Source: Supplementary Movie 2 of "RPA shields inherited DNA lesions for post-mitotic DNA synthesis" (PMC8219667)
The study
The authors use high-content imaging of human cancer cell lines, mostly growing without synchronisation, to ask whether DNA damage left from one cell cycle is passed on to daughter cells, and which proteins mark it. They study replication protein A (RPA), which binds single-stranded DNA, and compare it with 53BP1, a known marker of inherited damage.

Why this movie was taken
It is the live-cell, long-term part of the description of RPA in unperturbed cells. Untreated, asynchronously growing human U-2 OS cells (ALT-positive cancer cells) expressing RPA-GFP were filmed. Single greyscale panel; brightness is the RPA-GFP signal, and small bright spots within a nucleus are what the authors call RPA foci. No other marker of DNA or cell cycle stage is shown. 20x objective, 37 °C, one image every 30 min; the printed clock runs from 0 to 2310 min. Scale bar 10 µm.

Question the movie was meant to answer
How does the RPA-GFP signal, including any foci, behave over time in untreated cells and their progeny?

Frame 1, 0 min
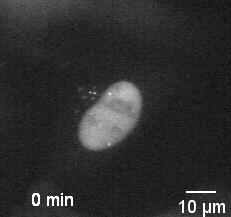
RPA is the heterotrimer that coats single-stranded DNA, protecting it from nucleases and secondary structure while replication, repair and checkpoint proteins such as ATR-ATRIP assemble on it. Most RPA is a freely diffusing nuclear pool, and a focus forms where enough single-stranded DNA collects many copies: a stalled fork, a resected break, or, in ALT-positive U-2 OS cells, a telomere under replication stress or being maintained by recombination. By following one untreated cell and its progeny, the experiment asks when such sites appear, how long they last, and whether they survive division or are cleared and formed anew.

The cell is now in interphase, with RPA-GFP confined to one intact, slightly indented oval nucleus about 25 µm long. Most RPA is in the soluble pool, which fills the nucleoplasm and is thinner in a few patches that are probably nucleoli. Two compact foci stand out near the nuclear edge, so the cell probably already carries a little persistent single-stranded DNA without any added damage. Without a cycle marker, S and G2 cannot be told apart, and telomeric origin is only a guess. The specks outside the nucleus, beside the indentation, may be autofluorescent perinuclear vesicles; they should not be counted as nuclear foci.

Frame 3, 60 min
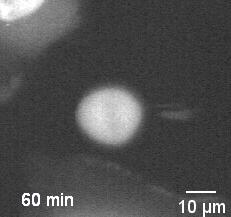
The cell has entered mitosis between 30 and 60 min. Its nuclear envelope has broken down and the soluble RPA now fills a rounded cell about 22 µm across, with no separate nuclear outline. A faint, slightly dimmer band runs through the middle, probably condensed chromosomes aligned at or near a metaphase plate and largely excluding RPA; without a DNA marker, the exact stage is tentative.

Entry this soon places the cell in late G2 at the start, resolving the S-versus-G2 uncertainty of the first note. Both foci were still present in the intact nucleus at 30 min, so this single-stranded DNA did not visibly prevent mitotic entry. None can be picked out now. RPA may have left these sites: in other work, mitotic CDK phosphorylation of RPA weakens its binding to some DNA structures. But rounding blurs the cell and spreads bright soluble RPA through its depth, so lost foci do not prove repair.

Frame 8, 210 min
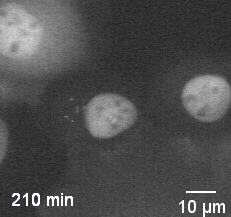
The cell has divided, and its two daughters, now probably in early G1, have packed RPA back into new nuclei. Division came between 60 and 90 min, so mitosis was prompt despite the earlier foci. At 90 min both nuclei had formed but barely outshone the cytoplasm, which still held much of the soluble RPA. The nuclei expanded mainly between 90 and 120 min and have stayed about 16-18 µm long and 13-15 µm wide since, while import, probably by importins, went on draining the cytoplasm. Nuclear filling therefore outlasted nuclear expansion. The RPA-poor patches, probably reforming nucleoli, sharpened, and the daughters moved apart from about 15 to 32 µm.

One daughter shows a small nuclear focus by 120 min and again at 180 min; a fainter spot at 210 min lies within about 1 µm of the 180 min place, beside a probable nucleolus, so this is probably one site. Its sister has none that is clear. Bulk replication is unlikely this early, so single-stranded DNA inherited by one daughter is possible, but the mitotic gap prevents tracing it to the mother's foci. Specks have reappeared outside this daughter's nucleus, fitting perinuclear vesicles rather than foci.

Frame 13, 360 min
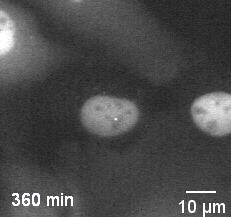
The daughter in the middle, about 4.5-5 h after division and probably still in G1, carries a compact RPA focus, now the sharpest seen since mitosis. It sits beside an RPA-poor, probably nucleolar patch. A weaker spot lay beside this patch from 180 to 330 min, and probably since 120 min, when the nucleus was turned differently; at 330 min another spot also appeared near the nuclear edge. This favours one lasting patch of single-stranded DNA, present since the first hour after mitosis, over a series of unrelated foci. It could be a damaged or ALT-type telomeric site. The sudden sharpness may mean more RPA bound, or only that the site moved into focus; one frame cannot separate these.

The sister, partly out of view, shows no clear focus despite its brighter nucleoplasm, so abundant soluble RPA alone does not make foci. The specks outside the nucleus shifted around it and faded, as mobile cytoplasmic vesicles would. The focus-bearing nucleus lengthened to about 20 µm but also narrowed, mostly reshaping rather than clear growth.

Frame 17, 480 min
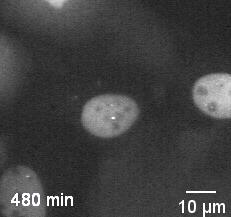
The middle daughter is holding RPA at one site instead of clearing it. The focus beside the probable nucleolus stays compact through every time point from 360 to 480 min, within about 1 µm of its place in the nucleus. That answers the doubt left at 360 min: this is no single-frame flash, though a lasting shift into focus could still explain its first brightening. About 6.5-7 h after division, with the nucleus scarcely larger, the cell is probably still in G1, so persistent single-stranded DNA fits better than an active fork. In other work, ALT cells keep RPA at telomeres within PML bodies, a plausible but untested identity here.

A second, weaker focus appears nearer the nuclear edge from 390 min, clearest at 420 min. The sister now shows faint, changeable specks in and around its RPA-poor patches, too weak to call foci securely. An unrelated cell moving in also carries a focus by 450 min, so such sites are not peculiar to this lineage. Both bright foci look stretched the same way at 480 min, probably from motion during exposure.

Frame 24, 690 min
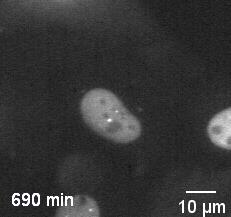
The middle daughter still holds RPA at its main site, now for at least 5.5 h since 360 min, in every frame examined. The focus keeps its place beside the same probable nucleolus even as the nucleus turns and, after 630 min, narrows into an indented shape about 23 µm long. A focus that moves with nearby nuclear structure is probably anchored to chromatin or a nuclear body. RPA molecules may exchange there while the single-stranded DNA persists.

The second focus has also lasted, so this cell carries two stable sites. They lie about 5-6 µm apart until 630 min and 3-4 µm apart afterward; the change coincides with the reshaping, so telomere clustering need not be invoked. About 10 h after division the cell could be nearing S phase, but no speckled replication pattern has appeared.

The sister's earlier lack of foci no longer holds: a spot beside a small RPA-poor patch shows at 540 min and, after fading, again at 630 and 660 min, before most of its nucleus leaves view. The unrelated neighbour keeps its focus too.

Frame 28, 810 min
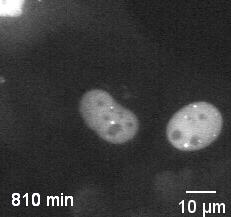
The two daughters now carry different numbers of RPA sites, and the sister has more. Its nucleus never fully left view and comes back with the same two probable nucleoli and brighter nucleoplasm. At 690 min its visible part lacked a clear focus, but by 720 min several had appeared; one lies where the 630-660 min spot did, about 6 µm from the same nucleolus, so it is a known site returning to view. The strongest, beside a probable nucleolus, persists through 810 min; now about five foci are visible, some at the nuclear edge. Its earlier scarcity of foci therefore did not last, though partial view and focal shifts may have hidden some. New single-stranded DNA at S-phase entry could explain the gain, as could ALT telomere activity, but a few discrete spots do not establish replication.

The middle daughter keeps its main focus, now for 7.5 h, and its second one. Both survived a brief waist in the nucleus at 780 min, which had partly relaxed by 810. Their spacing has varied between about 4 and 6 µm and is back near 5 µm, supporting nuclear reshaping rather than telomere clustering. About 12 h after division, this cell shows no sign of resolving either site.

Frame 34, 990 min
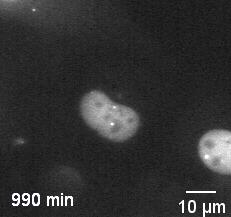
The sister is now holding RPA at fixed sites, as the middle daughter has done. Between 810 and 930 min its nucleus turned by about 50°, and three of its foci, the strong one between two probable nucleoli and two near the nuclear edge, turned with it and kept their relative positions. These are therefore lasting, chromatin- or body-anchored sites, which fits short-lived replication forks poorly and persistent damage or ALT-type telomeric DNA better. Its weaker spots vary from frame to frame, and by 990 min much of the nucleus is out of view, so the missing foci are not evidence of repair. The strong one remains.

The middle daughter keeps its main focus, now for 10.5 h, and the second beside the indentation. A further spot near this edge was distinct only at 870 and 900 min, so it may be brief or out of focus. About 15 h after division, neither daughter shows a replication-like pattern, although the bright soluble RPA pool could mask S phase.

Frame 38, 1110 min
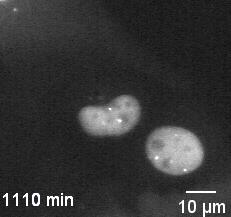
Both daughters are still keeping RPA at the same main sites about 17 h after division, and a rotation of the middle daughter's nucleus now tests whether they are anchored. That nucleus swings by about 45°, nearly all of it between 1020 and 1050 min. Its main and indentation-edge foci swing by the same angle, staying about 5-6 µm apart, so they move with the nuclear interior. The main focus, now followed for 12.5 h, looks elongated at 1110 min while the second stays compact; it may hide a close weaker site, but this could be transient.

The sister's whole nucleus, about 19 by 16 µm, has come back into view. Its strong perinucleolar focus and a nuclear-edge focus hold a spacing of about 10-10.5 µm from 1020 to 1110 min, so foci missing at 990 min need not have been resolved. Weaker spots along the opposite side fade, through changing focus or RPA release. Two tiers of site are plausible: a few persistent ones, probably damage or ALT telomeres, and weaker, variable ones. No replication-like pattern is evident.

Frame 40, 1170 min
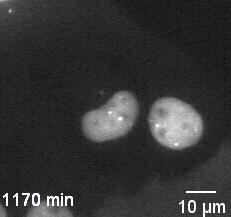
Both daughters still hold RPA at their main sites about 18 h after division, the middle daughter's main focus now for 13.5 h. Their nuclei turned in opposite directions by roughly 20-25°, and each cell's two main foci turned with the nucleus and its probable nucleoli, which again supports anchoring. The foci do draw closer, from about 5 to 4 µm in the middle daughter and from 10.5 to 9 µm in the sister. The middle nucleus is bending, and the sister's is rounding as the two cells shift by about 9 µm relative to each other, so reshaping or tilting out of plane explains this more simply than directed movement of damage or telomeres.

The possible second site within the middle daughter's main focus is not confirmed, because no separate companion emerges. In the sister, a weak spot near the edge opposite the strong focus shows at 1140 and 1170 min, while one beside that focus is distinct only at 1140. This fits variable weak sites, although tilt could bring them in and out of focus. Neither nucleus shows a replication-like pattern.

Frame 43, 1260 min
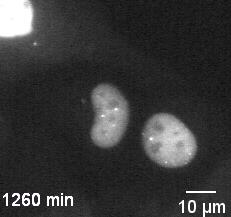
Both daughters still hold RPA at their main sites, about 19.5 h after division, and their weaker sites are now becoming clearer. In the middle daughter, whose main focus has lasted 15 h, the nucleus swings by about 50°, mostly between 1200 and 1230 min, and its two strong foci swing with it. Their spacing stays near 4 µm until 1230, then returns to about 5 µm by 1260. This reversal supports nuclear bending or tilt over telomere clustering. Weak extra spots in the lower lobe are visible at 1230 and 1260 min.

The sister keeps its perinucleolar and nuclear-edge foci about 9 µm apart. The edge focus dims by 1260 min, but the weak spot on the opposite side has been followed for 2 h since 1140, so at least one weak site is not transient. Tilt could explain both changes, though some new single-stranded DNA is possible. Neither nucleus shows clear replication patterning.

An unrelated, much brighter cell entering view is too saturated to judge for foci.

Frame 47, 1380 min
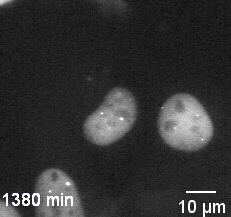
The sister has lost RPA signal from its strongest site, the first apparent loss of a long-lived focus since division. This focus, between the two probable nucleoli, is still bright at 1290 min, after about 9.5 h, but gone by 1320; only a faint spot lies near its place at 1350. Repair or RPA release is possible. But the edge focus already dimming at 1260 is barely visible at 1290 and also gone by 1320, while a spot on the inner side of one probable nucleolus and another at the near edge become sharper. A tilt or focal shift could explain these exchanges, so clearance is unproven. The weak site on the far edge, now followed for 4 h, persists.

The middle daughter keeps both strong sites about 21.5 h after division, its main focus now for 17 h. Their spacing rises from about 4.3 to 6.8 µm after 1350 min as the nucleus swings and broadens, again favouring reshaping over active movement. Another cell entering view also carries two foci. No replication-like pattern is clear.

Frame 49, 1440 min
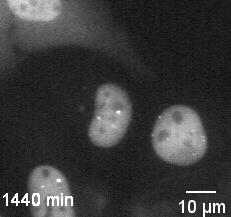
The sister now carries RPA at more, smaller sites instead of a few strong ones. From about four discernible spots at 1380 min it goes to roughly eight by 1440. The far-edge focus, followed since 1140, dims by 1410. A site toward the same side brightens at 1410, then gives way to a cluster of weak specks, while new spots appear at both nuclear margins. Many small patches of single-stranded DNA could mean replication stress late in S phase or ALT activity at several telomeres. The probable nucleoli also look sharper, so a focal plane closer to mid-nucleus could reveal edge spots without new RPA binding. The spots are too sparse to establish S phase.

The middle daughter keeps both strong sites about 22.5-23 h after division, its main focus now for 18 h. They turn by about 30° as the nucleus swings and bends, staying 6.5-7 µm apart, as anchored sites would.

The much brighter unrelated cell shows RPA in its cytoplasm too, probably from high expression, but no clear focus.

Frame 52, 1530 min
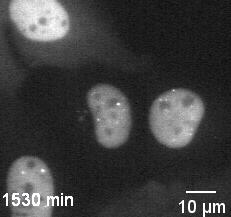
The sister's smaller RPA sites now look anchored too, which shifts the reading of the many spots seen at 1440 min: they were not all fleeting. Its nucleus turns by about 40°, roughly a third of that after 1500 min, and several spots turn with the probable nucleoli. One nuclear-edge spot stays about 6 µm from the same nucleolus throughout, and spots on the opposite margin keep roughly matching positions. The weak cluster near that margin has faded by 1470 min. Lasting small patches, at damage or ALT telomeres, fit the remaining spots better than brief forks, though 90 min does not exclude stalled forks.

The middle daughter keeps its main focus, now for 19.5 h, about 24-24.5 h after division. Its second focus becomes smaller and dimmer by 1530 min, as specks appear in the upper lobe. The two foci separate from about 7 to 8.3 µm while two nucleoli stay nearly equally spaced, so local chromatin movement is possible. Nuclear roll could explain both the dimming and the separation. Neither daughter has entered mitosis.

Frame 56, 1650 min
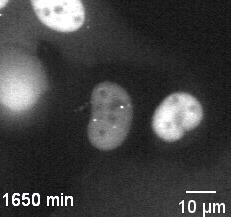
The unrelated neighbour, first seen near this lineage at 1380 min, is probably now entering mitosis while still carrying RPA foci. Both foci sit in its intact nucleus at 1590 min; by 1620 RPA fills an enlarged cell evenly with no nuclear outline, as expected after envelope breakdown, and by 1650 that cell has rounded into a bright blur. As with the mother cell, visible single-stranded DNA did not prevent entry. Losing sight of the foci does not show repair.

The sister's nucleus shrinks steadily over the two hours, its outline area falling by about a fifth, while it indents deeply and brightens. Soluble RPA is probably concentrated by contraction or lies in a thicker nucleus. Its small foci are indistinct by 1650, perhaps masked. This could precede mitosis, but the nucleus is still intact.

The middle daughter's strong foci both fade at 1560, then return by 1590. The weaker site in its lower lobe, traceable since 1230, is also clear again by 1620, making a third lasting one. That supports focus or roll over clearance at 1530. The spacing of the strong pair reaches about 10 µm as the nucleus broadens, about 26 h after division.

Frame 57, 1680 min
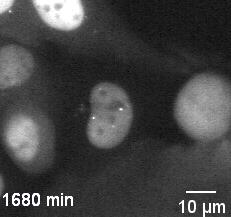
The sister has entered mitosis between 1650 and 1680 min, about 26-27 h after its birth. Its nuclear envelope has broken down, and RPA from the compact, bright nucleus has diluted through a rounded cell about 23 µm tall with no nuclear outline. The earlier two-hour contraction now looks like late G2 running into prophase, and the many small foci at 1440 min probably belonged to late S or G2. Since this cell must have replicated its DNA before dividing, the absence of a replication-like pattern in earlier notes cannot be used to exclude S phase. No foci are distinguishable, though the bright soluble RPA could hide them.

The neighbour has apparently finished dividing: one new nucleus is gathering RPA while the surrounding cytoplasm still holds some, as in this lineage at 90 min. The dimmer nucleus nearby may be its twin, or an interphase cell newly uncovered, since it lacks the same bright cytoplasm. Neither shows a clear focus.

The middle daughter, still in interphase, retains both strong foci, the main one now for 22 h, and its weaker third.

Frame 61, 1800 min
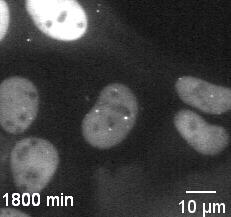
The sister has divided, and one of its two daughters already carries clear RPA foci. Division came by 1710 min, when RPA still filled two separating bodies; by 1740 both had re-formed nuclei, and importins probably drained the remaining cytoplasmic RPA by 1800. The upper granddaughter shows a spot at its nuclear tip from 1770 and a distinct interior focus by 1800; its twin shows at most a faint tip spot. This resembles the uneven start after the mother's division. So soon after mitosis, inherited single-stranded DNA fits better than new replication, but the foci cannot be traced through mitosis and new RPA loading is possible.

The middle daughter, undivided at about 29 h, has held its main focus for 24 h. Its nucleus turns by about 30°, and the second, third and a weak nucleolus-side spot turn with it at nearly constant spacings, so even its weaker sites look anchored. The second dims at 1710-1740 and returns, arguing against clearance.

In the neighbouring post-mitotic group, one nucleus now shows small perinucleolar foci.

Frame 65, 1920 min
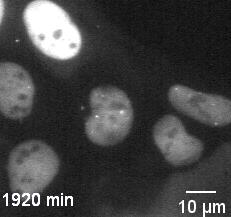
The middle daughter may be preparing for mitosis about 31 h after its birth, while still holding RPA at two long-lived sites. Its nucleus shortens from about 23 to 20 µm, its indentation deepens, and by 1920 min its nucleoplasm is brighter and more mottled. The sister's nucleus changed in a similar way before dividing, so prophase condensation is plausible, but the envelope is intact and reshaping or tilt could look alike. The main focus, now followed for 26 h, blurs at 1830 as the second disappears; both are sharp again by 1860, favouring a focal shift over clearance. Their spacing falls from about 9.8 to 8.5 µm with the contraction. The third focus is lost only at 1920.

The upper granddaughter's interior focus of 1800 gives way at 1830 to a different spot nearer its tip, and by 1890 spots there, at the tip and at the lower edge are visible together. It probably has several sites that pass in and out of focus. Its twin shows a clear tip focus at 1830 and 1860, faint again by 1890-1920, so both carry RPA sites within about 2-3 h of birth. The twin still has fewer, so the unevenness is one of number.

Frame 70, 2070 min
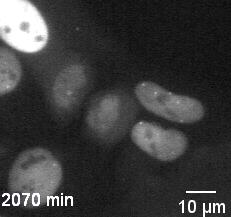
The middle daughter has divided about 33 h after its birth, having kept its two main RPA sites almost to mitosis. Both are sharp at 1950 min, the main one after 26.5 h; by 1980 the nucleus is compact and bright with several weaker spots that cannot be matched to them. This supports prophase at 1920. The envelope has broken down by 2010, and by 2040 a dim band crosses the rounded cell. The daughters then separate perpendicular to it, so it was probably a metaphase plate excluding RPA, strengthening the 60 min reading. A small spot does show in the mitotic cell at 2010 and 2040, but about 4 µm off the plate and near where a perinuclear vesicle lay before breakdown, so it is probably that vesicle rather than RPA on chromosomes. Mitosis shows no obvious delay.

By 2070, re-forming nuclei are regaining RPA while some remains cytoplasmic. One already shows a small spot, its twin none, an uneven start as after both earlier divisions in this lineage. Inherited single-stranded DNA is plausible, but blur and the mitotic gap prevent tracing.

The upper granddaughter, now fully in view, shows about five foci roughly 6 h after division. Its twin's tip focus, faint at 1920, is strong at 1980.

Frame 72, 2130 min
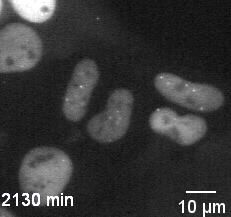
The middle daughter's two newborn cells have finished returning RPA to their nuclei, and both now hold RPA foci about 1-1.5 h after division. The cytoplasm has largely cleared by 2100 min, so most import was completed within about 30 min while the nuclei spread to roughly 20 µm long. In one nucleus, the spot already seen at 2070 sharpens beside a probable nucleolus. A second appears near the nuclear edge by 2100, and the pair stays about 6 µm apart. Its twin shows about three weaker spots only at 2130, so its earlier lack of foci was at least partly timing or blur. Single-stranded DNA carried through mitosis is plausible before replication, but rapid RPA loading at ALT telomeres is too.

The upper granddaughter keeps its five foci in the same order, with tip and lower-edge foci about 17 µm apart, so most look anchored. But the one next to the tip focus closes from about 5 to 3 µm of it. Local chromatin movement or tilting of the narrow nuclear tip could explain that. Its twin keeps its tip focus while its nucleus narrows at the waist, probably under cytoskeletal force: at about 7 h after birth, division is unlikely.

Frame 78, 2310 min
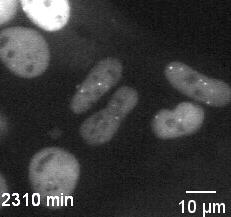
The lineage ends the movie still carrying RPA at lasting sites in all four cells, now about 4-4.5 and 10 h after their births. In the middle daughter's newborn with the stronger foci, the nucleus turns by about 20° and its two foci turn with it, staying 6-7 µm apart, so these sites look anchored from early G1. Its twin keeps mainly one small spot; the others come and go.

The upper granddaughter retains its five foci in order, and its tip and lower-edge foci stay about 17 µm apart. Its two interior foci draw together, from about 3 to 2 µm, so some sites shift locally or the nucleus rolls. Its twin's waist relaxes by 2190 min without division, supporting nuclear deformation. Its tip and waist foci dim at 2220 as the nucleus blurs, then recover by 2250-2280, which favours defocus over clearance; the waist focus ends sharper.

Across three divisions, RPA foci reappear soon after mitosis, unevenly between sisters, and some last for many hours. Inherited damage or ALT telomeres fit that pattern, but no focus was traced through mitosis.

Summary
RPA moves between a large soluble nuclear pool and sites where single-stranded DNA gathers enough copies to form a focus. The mother cell carried two foci, entered mitosis by 60 min and divided by 90 min. At each mitosis, envelope breakdown released soluble RPA through the cell, and the re-forming nuclei then reimported it, largely within about 1-2 h. The middle daughter held one focus beside a probable nucleolus, weak from about 120-180 min and sharp from 360 to 1950 min with brief blurs, and a second site for much of that time. Both turned with the nucleus, as chromatin- or body-anchored sites would. Its sister gained several foci by 720 min, lost its strongest between 1290 and 1320, perhaps by defocus, and divided by 1710. The middle daughter divided by 2070. All four granddaughters end with foci. Inherited damage and ALT telomeres both fit these sites; short-lived forks do not fit the lasting ones.

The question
The movie answers this partly. It clearly shows that untreated cells carry RPA foci (0, 690, 1260 and 2310 min), that one can be followed through nearly a whole cell cycle, from soon after mitosis to just before the next, and that foci do not visibly prevent mitosis. Weaker spots vary, although focal shifts account for some apparent losses. No focus can be assigned to chromosomes in mitotic cells (60, 1680 and 2040 min; a spot at 2010-2040 lies off the plate and is probably a vesicle). Foci reappear in progeny, often unequally: at 120, 1770-1830 and 2070-2130 min. The authors call such lesions heritable; here inheritance is plausible but unproven, because no focus could be traced through mitosis at 30 min intervals with bright soluble RPA. Without DNA, telomere, 53BP1 or cycle markers, origin and cycle stage also remain open. This is one lineage with a few neighbours.

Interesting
1. The middle daughter's main focus stayed beside a probable nucleolus and remained essentially single, although this cell must have replicated its DNA before dividing. It may be a telomere cluster in a PML body, or a rDNA-adjacent lesion. Persistence is well supported; identity is a guess. Image RPA with TRF2, PML, a nucleolar marker and PCNA, and use FRAP to test exchange.

2. The sisters divided about 26-27 and 33 h after birth. The slower one had the most stable foci, but the faster one had more, so focus number does not simply predict cycle length. With one pair, this may be chance. Track many pairs with a FUCCI reporter and a CDK2 or p21 sensor.

3. Newborn pairs show foci unequally at first, then the difference shrinks; in the sister's daughters it was already one of number rather than presence about 2 h after birth. The paper's companion two-colour movie also shows one daughter with an RPA focus soon after division and its sister with none clear. Unequal inheritance, unequal loading or defocus could explain it; confidence is low. Take z-stacks every few minutes through mitosis with H2B and 53BP1 labelled, and compare ALT-negative cells.

